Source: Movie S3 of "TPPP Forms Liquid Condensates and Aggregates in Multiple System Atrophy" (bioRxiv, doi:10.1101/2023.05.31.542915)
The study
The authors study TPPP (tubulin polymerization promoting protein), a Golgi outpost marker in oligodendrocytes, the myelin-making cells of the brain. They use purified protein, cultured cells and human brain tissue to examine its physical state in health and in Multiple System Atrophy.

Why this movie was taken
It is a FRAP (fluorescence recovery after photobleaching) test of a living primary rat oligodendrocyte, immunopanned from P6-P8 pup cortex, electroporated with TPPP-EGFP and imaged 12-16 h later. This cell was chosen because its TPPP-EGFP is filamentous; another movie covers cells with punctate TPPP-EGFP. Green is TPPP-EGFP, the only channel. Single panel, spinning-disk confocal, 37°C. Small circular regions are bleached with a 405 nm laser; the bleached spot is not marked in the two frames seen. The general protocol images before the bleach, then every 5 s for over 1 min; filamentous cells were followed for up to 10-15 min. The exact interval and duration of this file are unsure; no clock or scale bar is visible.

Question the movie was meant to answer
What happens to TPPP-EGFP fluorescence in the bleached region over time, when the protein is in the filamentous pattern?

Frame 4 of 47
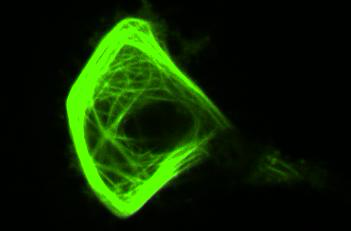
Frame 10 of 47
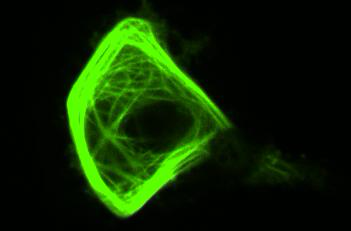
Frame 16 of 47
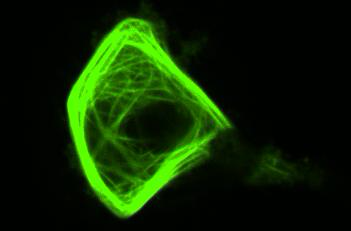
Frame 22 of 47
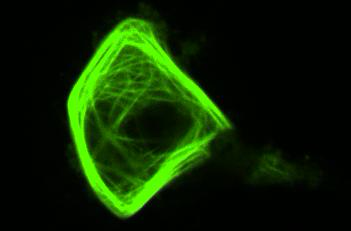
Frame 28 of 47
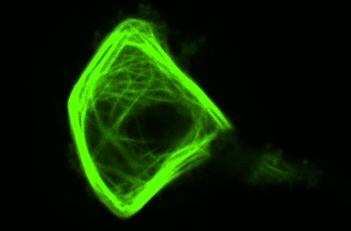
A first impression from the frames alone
Graded dimming becomes a sharp step: fibres regain TPPP-EGFP up to the gap edge, but not past it. Just after the bleach, the marginal bundle fades gradually toward the gap. By about frames 14-22 its strands are bright almost to their tips, then stop abruptly at an edge that has not moved. Exchange on intact filaments should blur such an edge and begin to reveal filaments inside the gap. A profile that steepens while it recovers suggests a physical discontinuity at the edge: severed filaments, destroyed binding sites, or TPPP photo-crosslinked in place. The alternative is that EGFP at the border was only reversibly darkened while EGFP in the gap was destroyed, with TPPP immobile on both sides. Under the first reading, the dark gap would not measure TPPP mobility at all.

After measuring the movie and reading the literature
Fibres refill to the bleach edge, not inside
In one oligodendrocyte, fluorescent TPPP partly came back on dimmed fibres on the cell-body side of a bleached circle but hardly at all inside it, so the dark circle may reflect local laser damage rather than TPPP that cannot move; damage itself was not tested.

The tests that would decide this cannot be run on the file: a tubulin label across the gap, a fixed-cell bleach, or a gentler 488 nm bleach. What follows is one cell and one bleach.

The authors bleached a circle at the base of a process and report that filamentous TPPP-EGFP does not recover. The circle does stay dark: its core falls from 184 to 15 and is 19 at frame 28. The bleach also dimmed fibres outside it. On the cell-body side these regain signal, about threefold on all three strands measured. Among pixels unsaturated before the bleach, those that lost 50-80% regain 25-31% of the loss; pixels inside the circle regain 3%.

The first reader was right that recovery stops at a fixed edge, but the edge does not form or sharpen. It is there in frame 4, matches the bleach circle in Fig. 3A, and its normalised width holds or widens. Only the bright side grows.

If fibres just inside the rim still had exchangeable TPPP sites, they should have gained. A crude transport model overpredicts the gap at least fivefold. Local 405 nm damage is therefore my leading explanation: broken fibres, or sites lost or crosslinked. This is inferred.

Several measurements count against it. Process-side fibres outside the circle, at matched distance, regain 11% at most, so poor recovery is not confined to the circle; interrupted supply or wider damage could explain that. Far-side fading, which I first took as the source of border signal, does not match it in time and is partly imaging loss. A quarter of the border gain is one whole-image jump at frames 8-9. The main rival, reversible EGFP darkening with immobile TPPP (principle), fits the fixed edge, the flat regained fraction and the two-phase pre-bleach fading. The one-sided recovery is the main evidence against it, unless dose or focus differed between sides.

Movie S2, a cell without fibres, recovers. The second filamentous cell, seen only as stills, keeps a sharp gap but shows no obvious border dimming, so border refilling is not replicated.

Neither ingredient is new. Sharp cytoskeletal disruption at the edge of a 405 nm field is published, and a review states that TPPP on microtubules is fast and dynamic by FRAP in NRK cells, contrary to the source's reading; TPPP-fusion bundles also recover. What remains is a caution: in this cell the dark circle alone is weak evidence that filamentous TPPP is solid.

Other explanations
1. Reversible EGFP darkening at the border, permanent in the circle, TPPP immobile (about 25%). For: fixed edge; near-simultaneous half-gain (5-8 frames); regained fraction nearly flat across bleach losses of 50-80% on the soma side; two-phase pre-bleach fading and the jump at 8-9 are what dark-state switching can give (principle). Against: process side does not recover at equal loss or distance; 67% of border gain comes after the jump. Different light dose or focus on the two sides could rescue it.
2. Intact sites but limited supply (about 15%). For: the process side, beyond the gap, hardly recovers. Against: pixels just inside the soma rim, next to refilled strands, do not gain over 44 frames.
3. Focus or display change alone (about 7%). For: jump at 8-9, late focus drift. Against: gain is graded in space, continues to about frame 22, and is absent on the process side.
4. A membrane seal or cut process (about 3%): diffuse signal and cytoplasmic texture remain in the gap.

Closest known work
PMC4611486 (opened), nearest for the edge: after 405 nm light actin bundles are 'sharply disrupted' at the edge of the lit area and microtubules are lost; differs in 240 s wide-field dose, fixed readout, no FRAP or TPPP. PMC7072251 (opened), nearest for mobility: a review stating that TPPP/p25-microtubule interaction is 'very fast and dynamic' by FRAP in NRK cells; the original study was not found or opened. PMC11342785 (opened): engineered TPPP-fusion microtubule bundles in NIH3T3 cells show FRAP recovery; constructs differ. PMC4169462 (opened): GFP photoswitching distorts FRAP. PMC9536589 (opened): vimentin FRAP profiles, severing assumed negligible. PMC4542545 (opened): keyword search found no FRAP. Left as new: only the contrast between border and circle in this oligodendrocyte, which questions the source's no-recovery claim.

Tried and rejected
Edge sharpening: rejected. Soma-side edge movement: not seen; the same fit does detect the process-side rim shifting from 25.2 to 20.9 px by frame 47. Far-to-near redistribution as a mass balance: withdrawn, since timing does not match. A 55% border recovery estimate: dropped because of pre-bleach saturation; 0.22-0.41 holds for unsaturated pixels. Centrosome-peak check: saturated, uninformative. Sector fit at 98-112 degrees: not used (mixes pixels outside the bundle). Local drift: too small. S2 bleach lies between frames 5 and 6; tips go 24 to 31, 36 to 49 and 56 to 72 (pre about 36, 51, 80), with moving puncta contaminating these.

